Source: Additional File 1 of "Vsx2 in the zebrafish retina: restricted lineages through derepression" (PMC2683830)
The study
The authors use transgenic zebrafish embryos with fluorescent reporters to follow retinal cells in the living eye, and ask what part Vsx2 plays in retinal progenitors and in the choice of cell fate.

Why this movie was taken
It is part of the basic description of the reporter line. It shows the developing retina of a live Tg(vsx2:GFP) embryo, with no knock-down or misexpression stated. Green is cytoplasmic GFP driven by vsx2 regulatory regions, so brightness is used as a readout of vsx2 activity. There is one panel and one colour. The methods for live imaging in general give confocal stacks about 40 µm thick, 1 µm steps, every 5-10 min for 24-42 h; the exact interval and embryo age for this movie are not stated. The printed clock reads 00:00:00.000 in both frames supplied, so it may not give real time. No scale bar is visible in those frames.

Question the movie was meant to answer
Does the GFP level of individual retinal cells change during development, and if so, in which cells, where and how?

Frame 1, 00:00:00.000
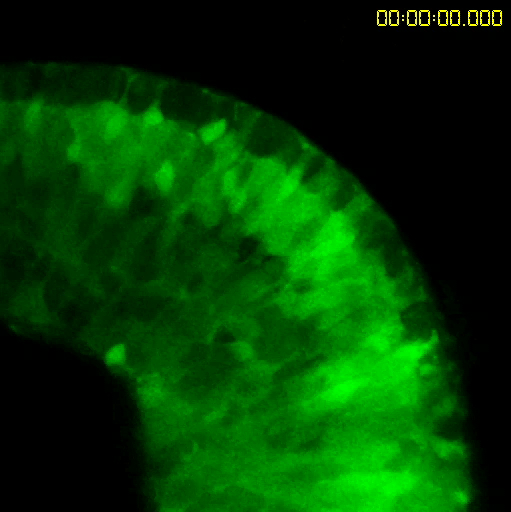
The embryonic zebrafish retina is a curved epithelium whose inner (basal) surface faces the lens, probably the dark space here, and whose outer (apical) surface faces the pigment epithelium. From other work, progenitors span this thickness, divide mostly at the apical surface, and give rise to ganglion cells, amacrine and horizontal cells, photoreceptors, bipolar cells and Müller glia. Vsx2 marks progenitors, is lost from most neurons as they differentiate, and persists in some bipolar cells and Müller glia. The movie asks whether individual cells lower, keep or raise vsx2-driven GFP as they choose among these fates. Because GFP is long-lived, fading will lag behind promoter shut-off and also reflect dilution by division.

The retina already appears to be sorting its cells. GFP is strongest in radially elongated cells of the outer-middle retina, where bipolar cells normally settle. Cells along the apical edge are dim, probably future photoreceptors, with thin GFP-positive processes running between them to the surface. The basal half is also dim, consistent with ganglion and amacrine cells. In one flank, GFP spans nearly the full thickness, suggesting a less differentiated region. A few isolated cells outshine their neighbours, including one beside the lens; their identity and history cannot be read from one frame.

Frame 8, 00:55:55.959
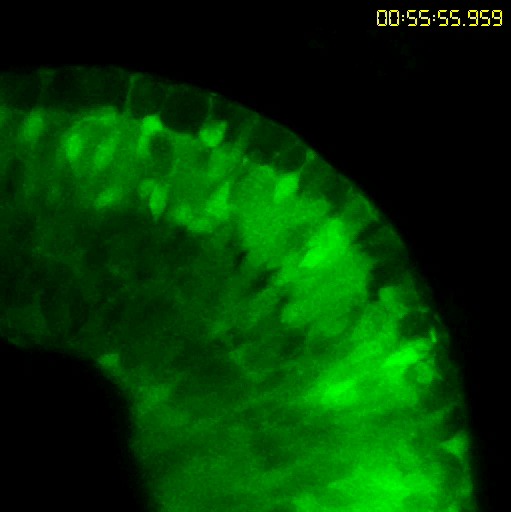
The inner nuclear layer is sharpening into GFP-high and GFP-low zones, so far mostly by rearranging cells: the bright central cells and the tissue between them hold nearly the same GFP level over the hour. Labels printed at eight minutes confirm the photoreceptor, inner nuclear and ganglion cell layers and the lens. In the more mature central region, the isolated bright cell in mid-layer sinks basally by about one cell width and grows spindle-shaped, its basal end drawn to a point. Neighbouring bright cells gather at the same depth, so the GFP-high band gains a crisp inner edge against the dim, probably amacrine, cells. These look like prospective bipolar cells settling, but Müller glia or late progenitors remain possible. Bright somata just under the photoreceptor layer stay put, with thin apical processes still visible between the dim photoreceptors. A round GFP-low cell becomes apparent within the band; its origin is unclear.

The presumed photoreceptors and the basal part of the peripheral flank each dim by roughly an eighth, as expected if vsx2 is already off there and old GFP is being lost, though bleaching could add to this. The bright cell beside the lens flattens and loses about a third of its signal. Stable GFP should not decay that fast, so movement out of the focal plane is likelier than promoter shut-off. The peripheral flank remains broadly positive, consistent with later differentiation.

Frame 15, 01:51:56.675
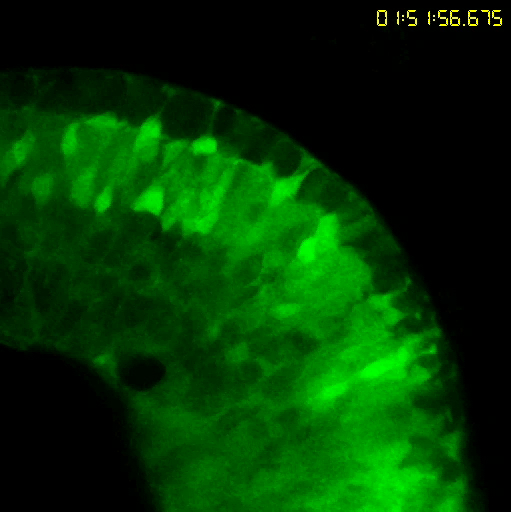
A subset of inner nuclear layer cells is now raising its GFP. The spindle-shaped cell I followed stays at the amacrine border and, with an adjoining positive cell, forms a compact, blunt-based wedge about a third brighter than an hour ago; an isolated cell under the photoreceptors gains about a fifth. The tissue around both stays level, so neither gain nor bleaching explains the rise. This fits vsx2 being turned up in prospective bipolar cells, although focus could add to it and no fate marker is present. The wedge's earlier point looks more like squeezing between neighbours than early axon growth. Beside it, columnar cells spanning much of the band also stand out more. The round GFP-low cell blends away among positive neighbours, probably by moving. Outer GFP-high cells remain anchored beneath the photoreceptors, one flattening against them.

Beside the lens, a large, round GFP-free body, nearly twice as wide as a neighbouring soma, appears within about eight minutes. Ganglion-layer cells retain residual GFP, so it is probably not simply a neuron dimming. In other zebrafish work, microglial precursors wait between lens and retina and then enter the differentiating retina (PMC8651297), which makes an incoming macrophage plausible; a dying cell or a fluid space are possible too.

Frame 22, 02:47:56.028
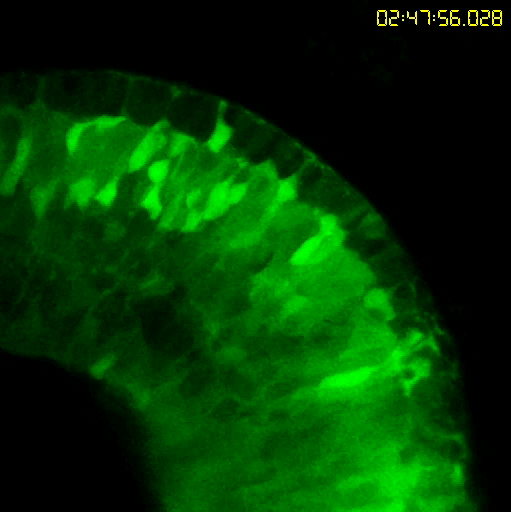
A growing subset of central cells raises its GFP well above its neighbours, and the band resolves into individual cells. Very bright signal now fills about three times more of the band than an hour ago, while the moderately positive cells between hold their level. A vertical cell beneath the photoreceptors that can be followed from one time point to the next gains about a fifth. Continued vsx2 activation in presumed bipolar precursors is the simplest reading, with sorting and focus adding to it. This cell and its flattened neighbour, separate somata, become joined by a thin bright bridge, together tracing an L.

The wedge I followed stretches radially and becomes two stacked lobes joined by a narrow neck. Because the lobes separate, rejoin and separate again without clear mitotic rounding, two sliding cells seem likelier than division.

Another GFP-high cell under the photoreceptors changes from flat to triangular, then shifts apically between two dim cells along a process to the surface. It may be a progenitor approaching apical mitosis, or a bipolar precursor moving along its apical process. Among the photoreceptors nearer the periphery, a moderately positive columnar cell rounds up.

The GFP-free body leaves the lens edge and lies deeper in the inner retina within eight minutes, later becoming diffuse. This favours a migrating macrophage over a fixed fluid space, though no marker confirms it. The cell at the lens edge partly regains its signal, which confirms that focus, not vsx2 shut-off, had dimmed it.

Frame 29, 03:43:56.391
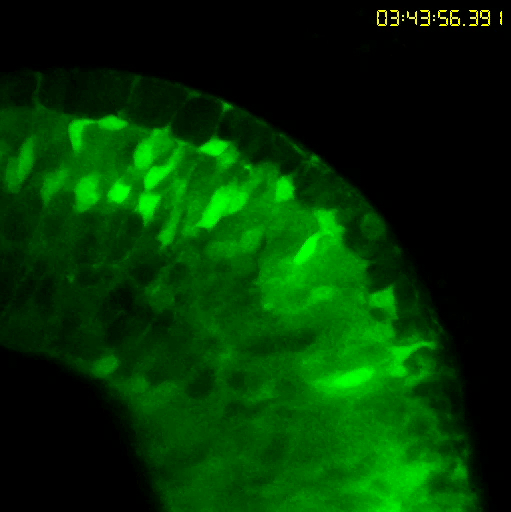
The GFP-high cells stay very bright while the moderately positive tissue around them begins to dim, by about a tenth in the central band, so their contrast now grows from both sides. They keep resolving into separate somata, mainly by sliding apart. The two stacked lobes lose their neck within about 25 minutes and are clearly distinct cells, although they come back into contact; the outer one elongates obliquely and the inner one stays compact at the amacrine border. No rounding preceded this, so two neighbours still fit best, although bipolar precursors can divide away from the apical surface in other zebrafish work. Nearby columnar cells taper basally, and one now reaches slightly past the border; a neighbouring cell's taper lengthened, then shortened again. Bipolar axons are known to form from basal processes that retract to the future inner plexiform layer (PMC4529032), so these may be early axons being remodelled, or glial or progenitor processes.

The GFP-high cell that had moved apically reverses, flattening beneath the photoreceptors as its apical process thins from view. This weakens my apical-mitosis idea and suggests it is settling, perhaps as a bipolar or horizontal cell. The moderately positive round cell among the photoreceptors stays round all hour without dividing, longer than mitotic rounding usually lasts.

The large GFP-free body moves sideways through the inner retina toward the more mature region and fades from the plane; a faint dark body is then visible again at about the same place.

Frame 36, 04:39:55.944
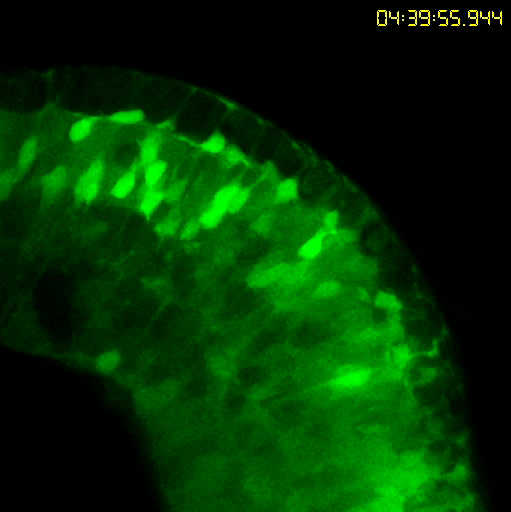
The retina is turning its sorted cells into layers with distinct neurites. The linked pair beneath the photoreceptors changes shape: the vertical cell becomes oval while its flat neighbour stretches tangentially, the thin bridge still joining them. A thin GFP-positive line now runs along the photoreceptor bases, probably the first neurites of the outer plexiform layer. In other zebrafish work horizontal cells flatten and move tangentially at this depth (PMC4529032), but bipolar precursors remain possible.

The two former lobes restack with a third GFP-high cell above them, without mitotic rounding, which again favours sliding neighbours. The long columnar cell beside them gives way to compact somata at the amacrine border, with fine basal tips that come and go like exploratory neurites. Toward the periphery, the broad positive patch breaks into separate elongated cells as its general GFP level falls, suggesting that the separation into GFP-high and GFP-low cells is spreading outward, though focus may contribute.

The round cell among the photoreceptors is replaced, within about eight minutes, by two dimmer rounded bodies side by side. This could be a late division in the plane of the layer, or a neighbour sliding in as the first cell leaves focus. Soon one faint, dark-rimmed body remains, so the case is unresolved.

The GFP-free body darkens again where it had faded, stays there for about half an hour, then lies farther toward the mature region and elongates; these stops and jumps support a wandering macrophage, if it is the same one.

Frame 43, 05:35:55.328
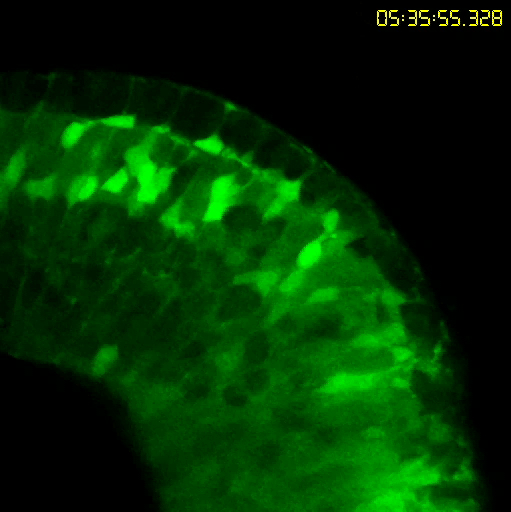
The inner nuclear layer keeps its GFP-high cells near the same high level while the moderately positive cells between them lose about another tenth of their signal. That fits vsx2 remaining on in a chosen subset and old GFP running down in the rest; the brightest cells are close to the display limit, so a further rise could be hidden. Meanwhile the cells probe and repack. The three stacked cells crowd into one cluster without mitotic rounding. At the amacrine border, a neighbouring cell briefly tapers into a long basal point, then shortens within about eight minutes; another bright cell puts out a small basal foot, then becomes blunt. Such reversals suggest exploratory neurites, perhaps axons of bipolar cells, although glial processes or focus remain possible. Fine, beaded GFP-positive strands become clearer deeper in, probably early inner plexiform neurites.

Beneath the photoreceptors, one cell broadens into a low triangle along the increasingly continuous outer plexiform line, compatible with a horizontal or bipolar fate.

For one time point the large GFP-free body carries a small, curved GFP-positive fragment against its side, perhaps debris of a vsx2-lineage cell being engulfed; eight minutes later both are gone. Sharply outlined, round GFP-low cells later appear in the amacrine region, probably differentiating neurons, though one abutting the bright band could be a migrating cell.

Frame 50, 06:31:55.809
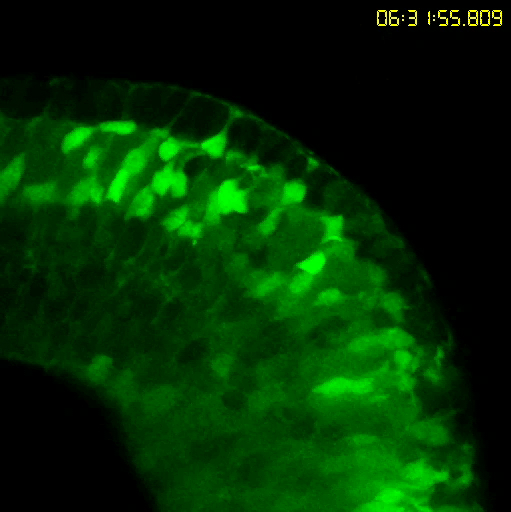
The GFP-high cells keep repacking, and some now look more like neurons tied to a synaptic layer. The stacked cluster comes apart: one member reaches the photoreceptor base, then within about eight minutes separates from the cell below it and becomes round, while a long oblique column stands out beside it. No rounding is visible before the split, so sliding neighbours still fit best, although a division between frames cannot be excluded. Thin tangential processes link the round cell toward the triangular cell, which becomes pear-shaped and keeps an apical process between photoreceptors. That retained process favours a bipolar precursor over my horizontal-cell suggestion.

At the amacrine border, a small bright basal tip appears and persists for about 24 minutes, longer than the earlier transient tapers, so it may be a young axon. The bright column nearby broadens and becomes angular; the round GFP-low body against it blends away, probably by moving. No followed cell clearly switches GFP level.

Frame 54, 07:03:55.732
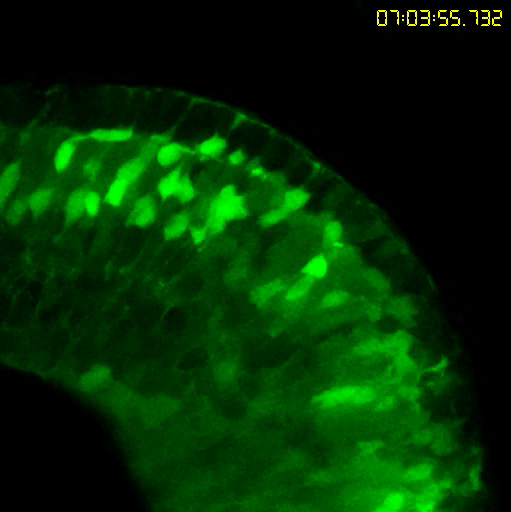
The bright cells under the photoreceptors are trading radial shapes for tangential contacts along the future outer plexiform layer. The cell I called a bipolar precursor goes from pear-shaped to oval while its apical process thins until it is hard to trace to the surface. Detachment or focus could explain that, so a horizontal-cell fate is open again and my preference for bipolar was too firm. A thin GFP-positive process still ties it to the round cell, and the older bridge between the tangentially stretched cell and its oval neighbour, in place for nearly five hours, persists.

Deeper in, GFP-positive beads line up in a tangential row between the amacrine and ganglion cell territories, with radial strands reaching it. This is probably the young inner plexiform layer, receiving processes from the bright cells or from glia.

At the amacrine border, a GFP-high cell sharpens over about 16 minutes into a wedge pointing at a small bright spot. That spot is lost in one frame, then returns in the same place, which fits a thin basal neurite, perhaps a young bipolar axon, passing in and out of focus. The two-lobed cluster becomes compact, then two-lobed again, consistent with sliding neighbours. No followed cell convincingly switches its GFP level.

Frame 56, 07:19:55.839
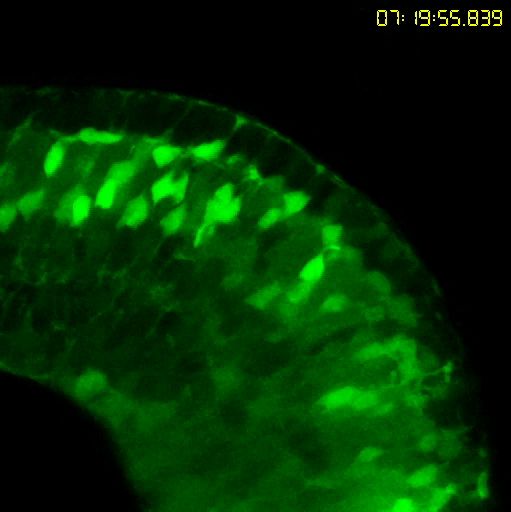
The GFP-high cells are refining polarised shapes and contacts, with no convincing change of GFP level. At the amacrine border, the small bright tip first flattens sideways, then becomes a slender, curved strand reaching basally, all within 16 minutes. It looks like a young bipolar axon or a glial process. It now appears to join the large GFP-high cluster, so my link to the neighbouring wedge-shaped cell is doubtful.

Toward the periphery, an isolated GFP-high cell narrows from triangular to spindle-shaped, and a fine curved process near its apical end becomes clearer. That suits a bipolar precursor but does not establish its fate. Beneath the photoreceptors, the round cell becomes angular and its partner stretches and points apically; their thin bridge persists, as does that of the other linked pair, strengthening the case for lasting outer plexiform contacts.

One bright cell at the amacrine border dims and recovers within 16 minutes, better explained by focus than by vsx2 switching.

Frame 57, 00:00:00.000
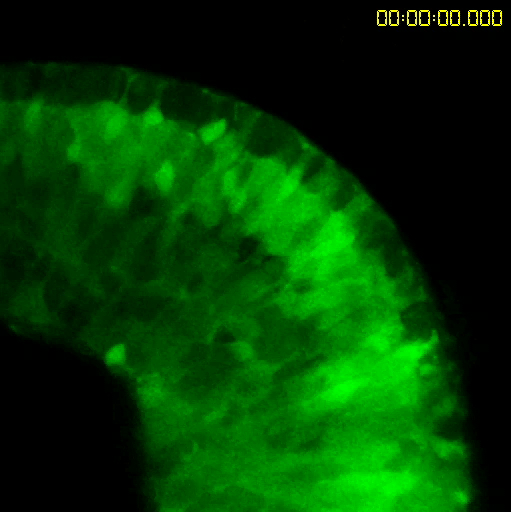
The retina has not reverted to an earlier state: the clock is back at zero and the opening scene has returned exactly, so the movie has restarted.

The comparison shows the net change over about seven hours. At the start, GFP-positive cells merge into a nearly continuous band, with peripheral cells positive through much of the retinal depth. By 07:19 they have become separate GFP-high somata among dim neighbours, with thin processes along the future outer plexiform layer. In the central band, very bright signal grew from almost none to about a tenth of the area, mostly in the first three hours, while the tissue between lost about a quarter of its signal, mostly afterwards. Two isolated cells beneath the photoreceptors can be followed for nearly the whole movie; their signal rises by about a third and a half while their surroundings fall. Vsx2 activation in presumed bipolar precursors, with promoter shut-off and slow GFP loss in others, would explain this divergence. Drift in focal plane and bleaching could contribute, and cells that dim could not be followed individually.

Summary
The embryonic retina separates vsx2:GFP cells into GFP-high and GFP-low populations as progenitors probably become neurons and glia. At 00:00, a broad, moderately positive band occupies the inner nuclear layer, between dim presumed photoreceptors and a dim basal retina; the periphery is positive through more of its depth, consistent with later differentiation. During the first hour cells mainly rearrange. Between about 00:55 and 02:47 a subset of central cells brightens strongly while the tissue between them holds its level; from then on the bright cells stay high and the tissue between dims. By 04:39 the bright cells are separate, several tapering basally at the amacrine border, and a GFP-positive line marks the probable outer plexiform layer. Separation then spreads toward the periphery. By 07:03 a beaded row marks the probable inner plexiform layer and thin bridges join bright cells beneath the photoreceptors. Tips that extend and withdraw suggest neurites being remodelled. Position and shape suit bipolar cells for many bright somata, but Müller glia, late progenitors and horizontal-like cells cannot be excluded. I saw no unambiguous division; one round cell among the photoreceptors may have divided at about 04:00. The last frame is a restart.

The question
Yes: GFP levels change in individual cells, and in opposite directions across the population. Very bright signal grows from almost none of the central inner nuclear layer to about 8% by 02:47 and 11% by 07:19. Two isolated cells beneath the photoreceptors, followed for nearly the whole movie, rise by about a third and a half and then level off near the display limit, while their surroundings fall. A third, at the amacrine border, rises by about a third by 01:52, though it then merges with a neighbour. The central tissue between the bright cells loses about a quarter, mainly after 02:47; photoreceptors and the basal part of the periphery lose about 40%, starting earlier; the central basal retina is low throughout and changes little. Uniform bleaching or gain change cannot produce opposite trends, though bleaching may add to the dimming. The simplest reading is that presumed bipolar precursors raise vsx2 activity while other cells shut it off and slowly lose GFP. Another movie of the study, with labelled nuclei in transplanted clones, also shows a few inner nuclear layer cells becoming brighter than fading neighbours. I could not follow any one cell from high to low; focal drift and movement contribute, and no fate marker is present.

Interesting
1. Bright cells beneath the photoreceptors form lasting linked pairs. One pair looks like a single L at 02:47 but is two somata, already distinct at 02:07 and bridged from about 02:15 to the end. Neighbouring precursors may be making early tangential contacts; horizontal cells flatten and migrate here in other work, and some divide (PMC4529032), so sisters cannot be excluded. Low confidence on identity. Test with a membrane reporter, clonal labelling from earlier, and bipolar and horizontal-cell markers.

2. A large GFP-free body appears at the lens edge at 01:52, moves through the inner retina toward the mature region with pauses, and carries a small GFP-positive fragment for one time point at 04:48 before vanishing. Microglial precursors enter the zebrafish retina from the lens side as neurons differentiate (PMC8651297), so it may be one clearing a dying cell. Moderate confidence that something moves, low that it is one cell. Test with an mpeg1 reporter, a cell-death marker and macrophage depletion.

3. A GFP-positive cell sits at the lens edge throughout, among dim ganglion-layer cells. It loses about 40% of its signal in the first 75 minutes and partly regains it, probably through focus, and then shows no steady trend. It could be a late-differentiating or displaced neuron keeping inherited GFP, or a glial endfoot. Low confidence. Test with isl2b and gfap reporters, vsx2 in situ, and photoconvertible protein to separate new from old reporter.

